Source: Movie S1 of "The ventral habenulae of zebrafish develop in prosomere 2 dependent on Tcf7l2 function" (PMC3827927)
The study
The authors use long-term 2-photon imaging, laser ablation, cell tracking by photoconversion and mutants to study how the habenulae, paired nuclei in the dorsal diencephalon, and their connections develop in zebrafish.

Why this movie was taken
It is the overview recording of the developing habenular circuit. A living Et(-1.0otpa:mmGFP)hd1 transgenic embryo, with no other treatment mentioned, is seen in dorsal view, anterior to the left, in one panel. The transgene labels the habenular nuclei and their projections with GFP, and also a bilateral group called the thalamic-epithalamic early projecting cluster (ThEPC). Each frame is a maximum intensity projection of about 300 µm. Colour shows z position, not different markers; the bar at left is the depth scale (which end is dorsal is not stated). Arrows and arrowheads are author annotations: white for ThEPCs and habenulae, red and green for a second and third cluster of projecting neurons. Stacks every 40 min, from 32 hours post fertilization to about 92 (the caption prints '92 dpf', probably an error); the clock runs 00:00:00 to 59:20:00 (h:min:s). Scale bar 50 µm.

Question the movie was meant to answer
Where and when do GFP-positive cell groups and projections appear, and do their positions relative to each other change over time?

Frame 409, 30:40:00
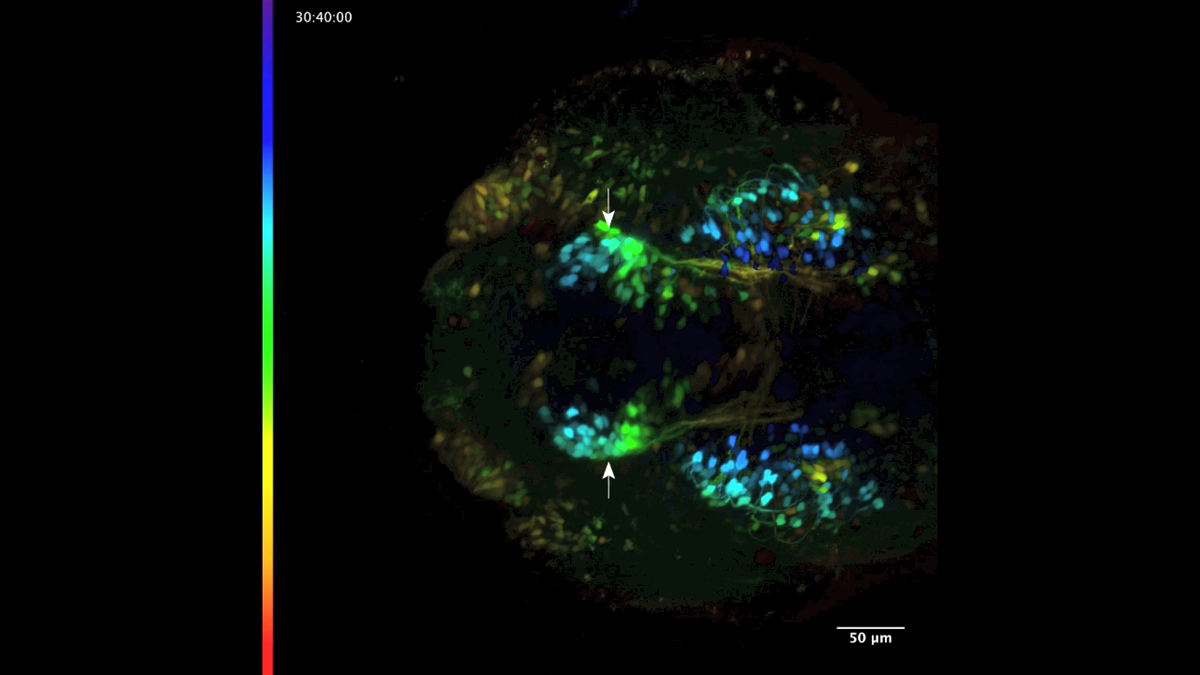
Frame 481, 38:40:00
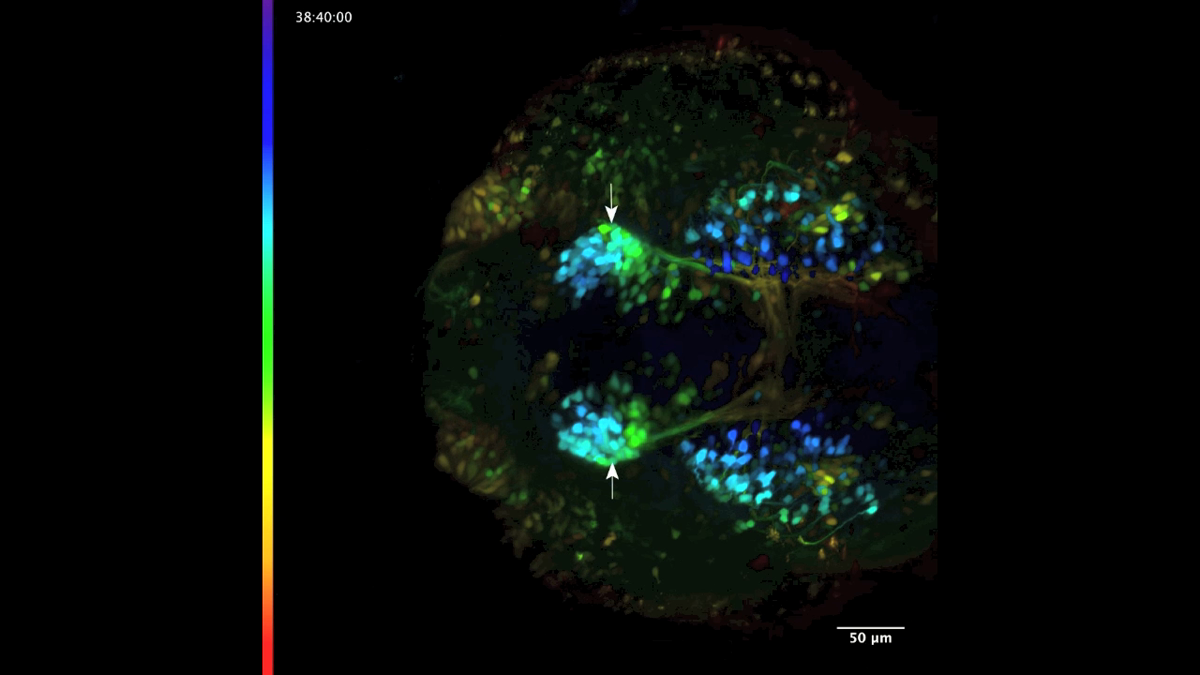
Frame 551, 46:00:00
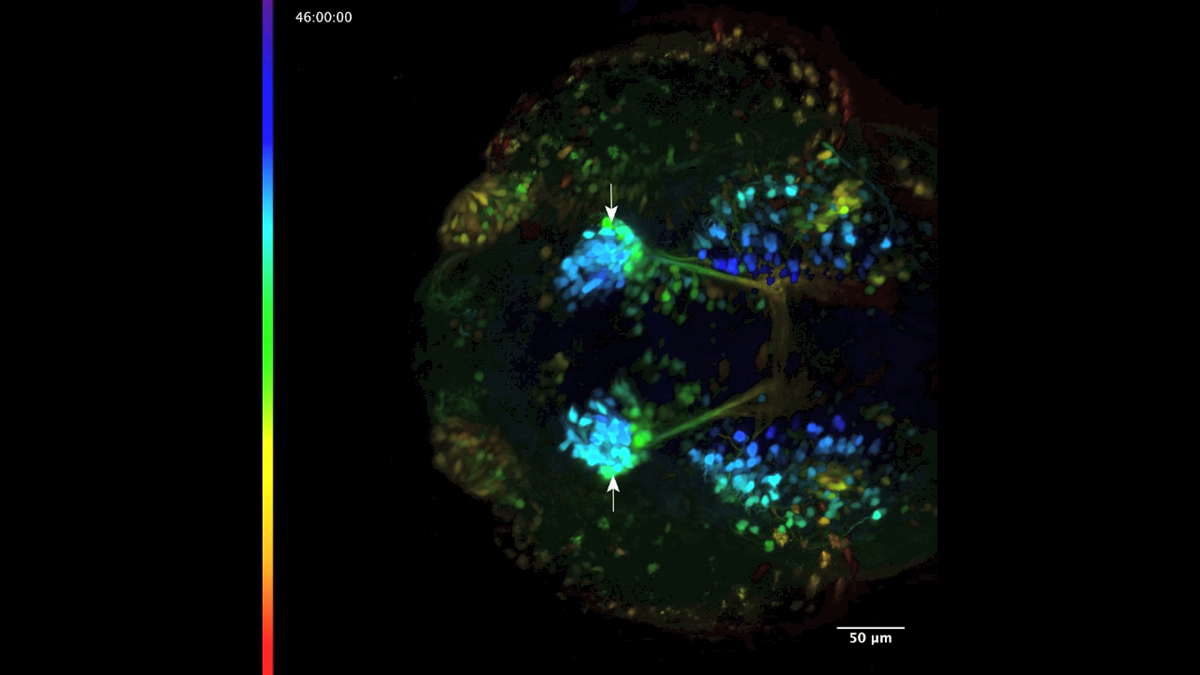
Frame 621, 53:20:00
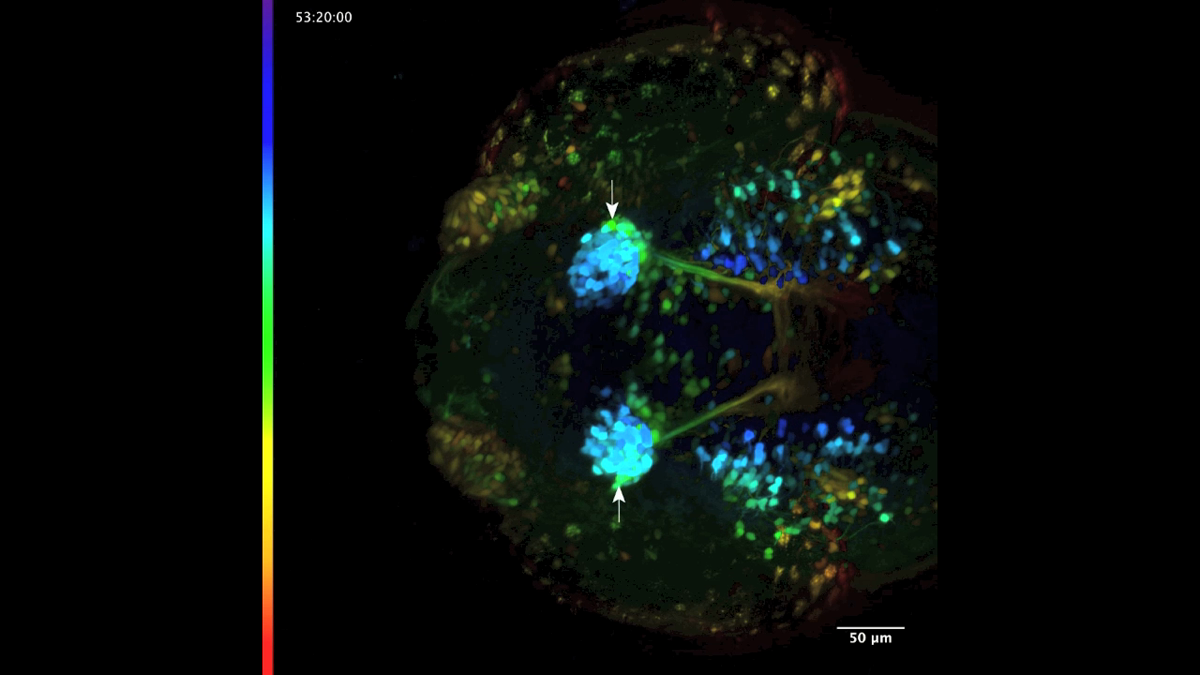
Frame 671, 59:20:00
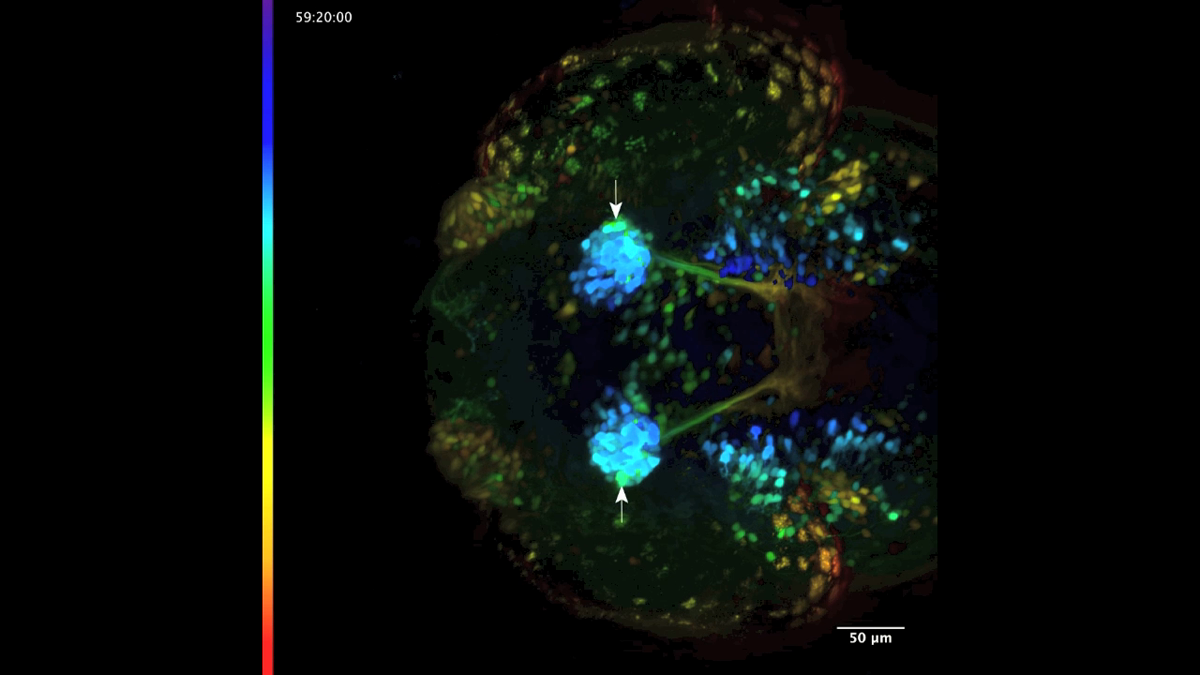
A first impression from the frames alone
Scattered medial neurons at about ThEPC depth grow into an arc of cells between the two complexes. Seen: cells fan out medially from each ThEPC from about 20:00. They persist after the ThEPC itself is largely covered, and by about 50:40 they form a loose chain from the right complex toward the medial left side. Their depth is like that of the ThEPC and unlike that of the habenula. Inference: they may be a thalamic source that keeps supplying the ThEPC, cells leaving the ThEPC, or independent thalamic neurons maturing in place. The companion recording's single lateral move favours the first at early stages. A late stream would mean that the ThEPC is assembled over days.

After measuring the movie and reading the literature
Late neurons light up near the brain midline
Between about 63 and 92 hours, more and more fluorescent cells become visible in the gap between the two habenulae of one zebrafish embryo; only 1 of 19 followed cells moved clearly outward, so a late stream feeding the early thalamic cluster was not seen, but where the cells come from is untested.

The decisive test, marking the medial cells themselves and following them, was not done by the authors as far as I could read and cannot be run here. What follows separates what is seen from what is inferred.

Seen, in one embryo: scattered cells between the two early thalamic clusters (ThEPCs) increase. Detections in a central box rise from 5 to about 25, with dips, their area grows from 96 to 1124 um2, and the cell-free gap across the midline shrinks from 72 um to 3 um by about 50:40. The field is bilateral, and the 'arc' is a projection: roughly half the cells have ThEPC hue, while anterior ones lie between ThEPC and habenula. Flat neighbours and habenulae that do not approach each other argue against gain or compression alone, though dim cells crossing a fixed threshold contribute.

Movement: of 19 cells followed to the end, 1 moved laterally by more than 5 um, 11 kept their distance from the midline within 5 um, and 7 moved medially by more than 5 um; the small medial shift is borderline (p 0.049) and is not explained by local drift. Ten of 19 brightened more than 1.5-fold. A late lateral stream into the ThEPC is thus not seen, but 'maturing in place' fits only the majority. Movie S2 does show lateral moves towards the cluster before 52 hpf, so an early supply is compatible with the data.

Descent: in the authors' photoconversion stack (one wild type), tissue in and around the ThEPC was converted at 50 hpf. At 4 dpf, 52 of 62 GFP-positive outline-slices within 35 um of the midline are unconverted, including 14 of 14 within 15 um, whereas 141 of 221 at 60-110 um are converted. This argues against emigration from the ThEPC as the main source. Ten of 62 are converted, so a minority may have that origin, and dilution by division is not excluded.

Inferred: the cells are probably thalamic neurons differentiating near the ventricular wall, a known larval proliferation zone. I put this at about 60%. Identity is unmarked, and first-seen time does not follow distance from the midline (rho -0.12).

The paper marks ThEPC cells staying outside the habenulae (Fig 1a''') and outlines medial cells in Fig 3b without comment; the late growth is not described in the text read. The single tcf7l2 mutant stack lacks them at deep levels, but with one animal per genotype, automatic thresholds and unexplained shallow near-midline outlines, that is only a lead. Converting the medial region at 55-75 hpf in both genotypes would decide it.

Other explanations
1. Late supply of the ThEPC from medial cells (about 12%). For: before 52 hpf in Movie S2 several authors' tracks run laterally/posteriorly towards the left cluster, up to about 20 um by eye; some daughters do not. Against: 1 of 19 late tracks lateral by >5 um. Cells migrating while dark or hidden under the habenula would be missed.
2. Cells leaving the ThEPC medially (about 15%). For: 7 of 19 tracks medial by >5 um; 10 of 62 medial outlines converted, 7 of them 15-25 um from the midline. Against: 52 of 62 unconverted, 0 of 14 nearest the midline. Cannot be excluded for a minority of cells.
3. The anterior members are habenular or habenular-precursor cells (about 30% for that subset, overlapping the other readings). For: intermediate hue 0.41-0.48 and contact with the left complex. Against: posterior members stay at ThEPC hue. Identity untested.
4. Gain, detection threshold or compression (under 10%). Some apparent new cells may be old dim cells. Against as the sole cause: flat neighbours, and habenulae that do not approach each other (y 259/428 at frame 409, 265/441 at 671).

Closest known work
PMC3827927 (source, opened): same line and region, thalamic origin of ventral habenula, dividing ThEPC cells before 52 hpf, converted cells at 4 dpf. Left as new: the timing, growth and motion of the late medial cells, which it displays but does not describe.
PMC10112928 (opened, passages): thalamic proliferation zone, stem cells lining the ventricle at 72 hpf; the nearest account of a source. Differs: fixed her-gene/Sox2 staining, no hd1 cells, no live tracking in passages read. It makes late neurons near the midline expected.
PMC4194317 (opened, passages): tcf7l2 mutants and dorsal habenular asymmetry; Tcf7l2+ cells ventral to habenulae noted; no medial GFP population in passages read.
Not opened (openings only): PMC3236734 (Lhx2/Lhx9 in thalamic differentiation), PMC5670518 (thalamic nucleus projecting to habenula). Searches: checks.

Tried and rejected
First S6 outline classifier was too strict, missed outlines visible by eye and failed on the mutant; replaced. An ordered lateral-to-medial sequence of appearance was tested and not found. First drift run failed on a library argument, redone. My earlier wording that medial outlines are 'almost all' unconverted was too strong (52 of 62) and is narrowed, as is 'stay in place' (11 of 19).

